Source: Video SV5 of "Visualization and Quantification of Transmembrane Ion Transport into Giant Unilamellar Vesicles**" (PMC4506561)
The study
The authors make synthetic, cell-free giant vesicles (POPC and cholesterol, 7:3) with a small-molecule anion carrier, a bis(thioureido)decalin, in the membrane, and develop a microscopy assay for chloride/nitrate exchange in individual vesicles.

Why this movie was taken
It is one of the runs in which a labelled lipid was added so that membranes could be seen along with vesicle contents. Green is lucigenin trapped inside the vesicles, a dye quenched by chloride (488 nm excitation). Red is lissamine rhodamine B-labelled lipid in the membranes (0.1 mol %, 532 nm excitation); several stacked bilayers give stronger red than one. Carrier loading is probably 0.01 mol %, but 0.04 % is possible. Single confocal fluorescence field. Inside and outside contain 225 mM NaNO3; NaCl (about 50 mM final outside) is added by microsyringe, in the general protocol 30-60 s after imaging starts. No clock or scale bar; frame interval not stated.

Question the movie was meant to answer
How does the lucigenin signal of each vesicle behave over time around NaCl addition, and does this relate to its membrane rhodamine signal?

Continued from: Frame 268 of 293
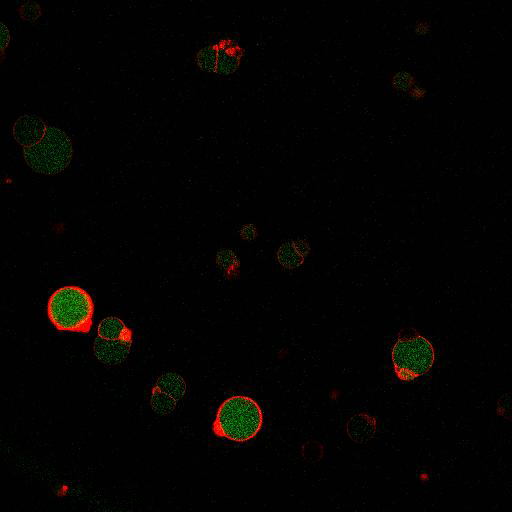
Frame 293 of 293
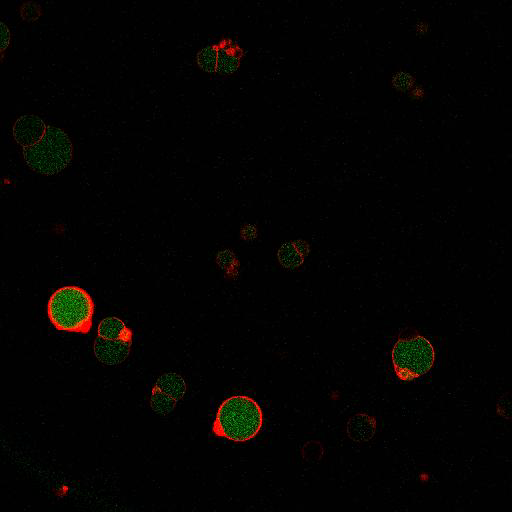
The vesicles end the movie in the same near-steady state, with little change in lucigenin beyond the frame-to-frame flicker. Chloride and nitrate are probably still being shuttled both ways across the faint-rimmed membranes, with little net exchange. Their closed septa and persistent outlines show that these compartments survived the whole run with residual dye inside.

Over the movie, thin-rimmed lumens first contracted and brightened, then the faint-rimmed ones faded and nearly levelled off at about 5-25% of their starting signal. The right-hand vesicle and the strongly ringed upper lumen, with intermediate rims, end near 45%, and the two thick-rimmed vesicles near 70% and 95%. That order fits chloride entry slowing as bilayers are added in series, and suggests that strongly rimmed vesicles should be excluded when measuring transport across a single membrane. Only two vesicles are clearly thick-rimmed, carrier loading is not visible, and the arrival of NaCl is inferred only from the contraction, so the link remains a correlation. Carrier-free vesicles would help separate transport from bleaching.

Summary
Each vesicle is a POPC/cholesterol membrane enclosing nitrate and lucigenin. The decalin carrier should bring chloride in and take nitrate out, and chloride quenches the dye. The movie has no clock, so times are frame numbers.

In frames 1–10 lumens held unquenched dye. Dimming in frames 3–9 reversed, so it was a disturbance of the optical section, not transport. From about frame 11 to 19, thin-rimmed vesicles contracted while their lumens brightened by roughly 5–25%: the added salt probably drew out water and concentrated the dye. The smallest lumens began to fade by frame 19 and all faint-rimmed ones by frame 28. The large compound vesicle's larger lumen fell to half its starting signal by frame 83, then slowed, and most faint-rimmed lumens nearly levelled off after frame 194. Septa and outlines persisted, so quenching inside sealed compartments generally fits better than leakage or bursting.

Vesicles with more rhodamine-lipid faded more slowly. The right-hand vesicle and the strongly ringed upper lumen of the two-compartment vesicle ended near 45% of their start, the two thick-rimmed vesicles near 70% and 95%, and faint-rimmed lumens near 5–25%. Stacked bilayers probably slowed chloride, which must be carried across each in turn.

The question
The movie answers it largely. Lucigenin in faint-rimmed vesicles first rises slightly, then falls gradually and nearly levels off, and the loss shrinks in steps as rim rhodamine rises. Frames 19, 83 and 293 show this best. Lumen size also matters: among faint rims, the small lower-right vesicle halves its peak signal by about frame 24 and the large compound lumen by about frame 63. Size alone does not explain the thick-rimmed vesicles, which are about as wide as that large lumen. Because the thickest-rimmed vesicle hardly fades, uniform bleaching does not explain the rest. Another run with labelled membranes also shows faint-rimmed lumens losing most of their signal while a vesicle with a strong rim keeps about half.

NaCl arrival is inferred from the contraction, not seen, and only two vesicles are clearly thick-rimmed. Carrier loading per vesicle is unknown. The link between rhodamine and rate is therefore a supported correlation.

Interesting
1. Vesicles respond osmotically before they quench. From frame 10 to 19 the radii of the right-hand vesicle and the large compound lumen fall about 9%; 50 mM NaCl added to 225 mM NaNO3 predicts about 6–7%. In the two-compartment vesicle a cleft opens at the septum and the upper lumen rounds up, and small side chambers crumple, as expected when deflation leaves spare membrane (PMC10859933). The thick-rimmed vesicles contract later, over roughly frames 20–80, which suggests slower water loss too. Vesicles in other runs of the study also shrink and brighten. Later outlines of thin-rimmed vesicles grow again, by re-swelling or a returning section. Confidence is fairly high for the water loss, low for the re-swelling; test with z-stacks and osmotically matched NaCl. Fitted rates should allow for the initial brightening.

2. The thickest-rimmed vesicle gains a rhodamine-lipid mass that appears around frames 31–46 and is full by about frame 83, as the vesicle slowly shrinks. A faint patch shifts round its wall beforehand, so a clump may have rotated into view, or spare membrane may have gathered there. The cause is uncertain; test with faster z-stacks, with and without an osmotic step.

3. The small upper-left vesicle fades slowly until frame 38, then loses about two-thirds of its remaining signal by about frame 48 and ends lowest of those measured, with its membrane still visible. A transient pore that let dye out or chloride in is possible (low confidence). Test with a second trapped dye that chloride does not quench.

